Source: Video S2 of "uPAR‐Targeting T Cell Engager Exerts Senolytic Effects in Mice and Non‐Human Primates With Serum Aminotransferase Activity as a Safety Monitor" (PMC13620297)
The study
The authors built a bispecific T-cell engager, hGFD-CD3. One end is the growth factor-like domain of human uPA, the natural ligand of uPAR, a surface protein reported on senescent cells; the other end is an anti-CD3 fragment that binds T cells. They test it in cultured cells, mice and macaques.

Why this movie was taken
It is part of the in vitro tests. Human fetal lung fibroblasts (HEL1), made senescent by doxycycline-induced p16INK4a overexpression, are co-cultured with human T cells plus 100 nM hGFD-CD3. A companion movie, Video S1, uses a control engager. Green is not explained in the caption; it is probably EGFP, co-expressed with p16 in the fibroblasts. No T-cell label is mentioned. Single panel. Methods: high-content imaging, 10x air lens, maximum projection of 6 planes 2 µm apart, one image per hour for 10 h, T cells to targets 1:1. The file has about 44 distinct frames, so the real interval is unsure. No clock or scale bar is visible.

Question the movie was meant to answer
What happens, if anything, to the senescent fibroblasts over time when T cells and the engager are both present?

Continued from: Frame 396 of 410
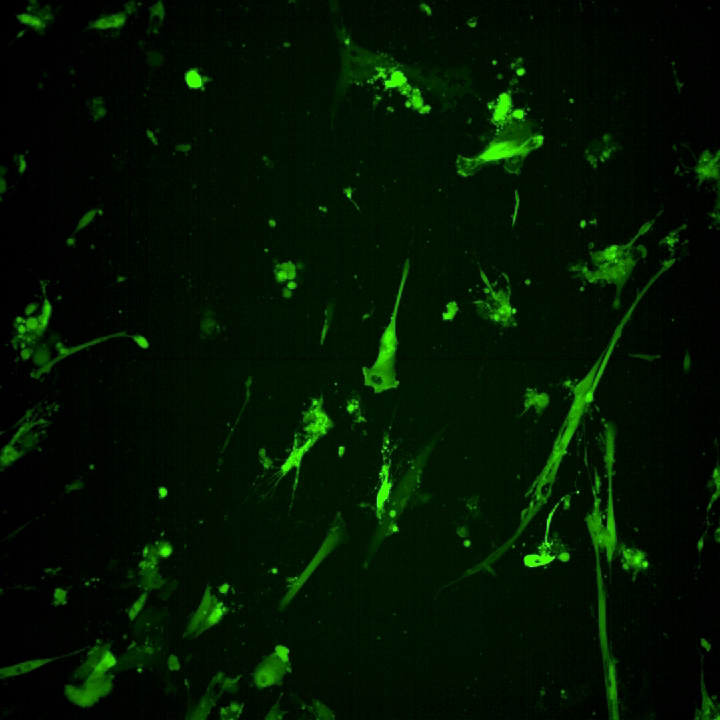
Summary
These senescent fibroblasts cannot divide to replace losses, because p16INK4a blocks CDK4/6. The engager should hold uPAR on a fibroblast and CD3 on a T cell together, triggering perforin and granzyme release without peptide-MHC recognition. The T cells are unlabelled, so only the targets report the outcome.

Frames are the only time scale. From frame 16 the file holds 38 distinct images, each shown for about ten frames, and the last is held to the end. Frames 1-15 repeat two late images, so the true start is frame 16. At frame 16 most fibroblasts are long and spread, with some compact bodies already present. Through about frame 136 they mostly crawl, recoil and re-spread, with one clear collapse near the lower edge at 76. From about 166 contraction outweighs recovery, and by 196 several blebbed cells still hold their reporter, suggesting caspase-driven dismantling within sealed membranes. Collapse then spreads cell by cell, reaching the central bundle by 326 and the triangular cell by 336. Remnants that swell and fade, probably by leaking, appear from 206 and become commoner late. A minority stay spread, including the right-hand spindles, the two-pronged cell and the double-lamella cell, which rebuilt its lamellae.

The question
Largely yes. After a lag, most senescent fibroblasts in this field contract, bleb and fragment one at a time. Reporter-covered area falls by about 10% between frames 26 and 136, then from about 22% of the field to 11% by the end. The control-engager movie (Video S1) shows the same early 10% dip but ends at about 24%, with the field still full of spread cells. This argues against culture stress or bleaching as the main cause and supports dependence on the targeting engager. The lag and staggered deaths fit T cells finding targets and killing them individually. Frames 16 and 136 show the largely spread population, 196 the first wave of apoptosis-like bodies, 296 the mounting loss, and 386-396 the extensive but incomplete result.

The limits are one field per condition, unseen T cells and synapses, and no death marker. Some cells looked damaged at the start. The control also has occasional collapses, so no single death can be assigned to a T cell. Specificity for senescent cells is not tested here.

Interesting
1. Collapse can be reversible. The slender cell recoiled by 96, re-spread by 136 and survives to the end as the two-pronged cell. Others only paused: a small central spindle balled up by 176, re-elongated by 296 and balled up again by 316, and the upper-right cell did the same between 186 and 206. In the control, one spindle rounds up with large blebs at 66 and re-spreads by 96, so rounding and blebbing alone do not prove death. Repairable T-cell hits that add up to death are known for tumour cells (PMC8410835) and could explain the relapses, as could incomplete repair after one hit. Fairly sure of the sequences, unsure of the cause. Test with labelled T cells and a calcium reporter in the fibroblasts.

2. Corpses persist, then swell and fade. The lower-edge cell collapses at 76, stays bright through 196, becomes dim round blebs at 206 and is gone at 216; the mass on the dim flat cell appears by 276, swells at 356 and is gone at 366. This suggests apoptosis, then secondary necrosis with few phagocytes to clear debris. Fairly sure of the order, moderately of the mechanism, since detachment could share the last step. Test with a caspase-3 reporter, annexin V and propidium iodide, with and without caspase inhibition.

3. Some fibroblasts outlast their neighbours, notably the right-hand spindles and the two-pronged cell. They may carry less uPAR, resist granzymes, or simply not have met a T cell. Reporter-free spots occur in cells that later die, in survivors and in control cells, so they do not mark killing contacts. Unsure. Stain uPAR before imaging, track contacts, and extend the recording at higher T-cell ratios.

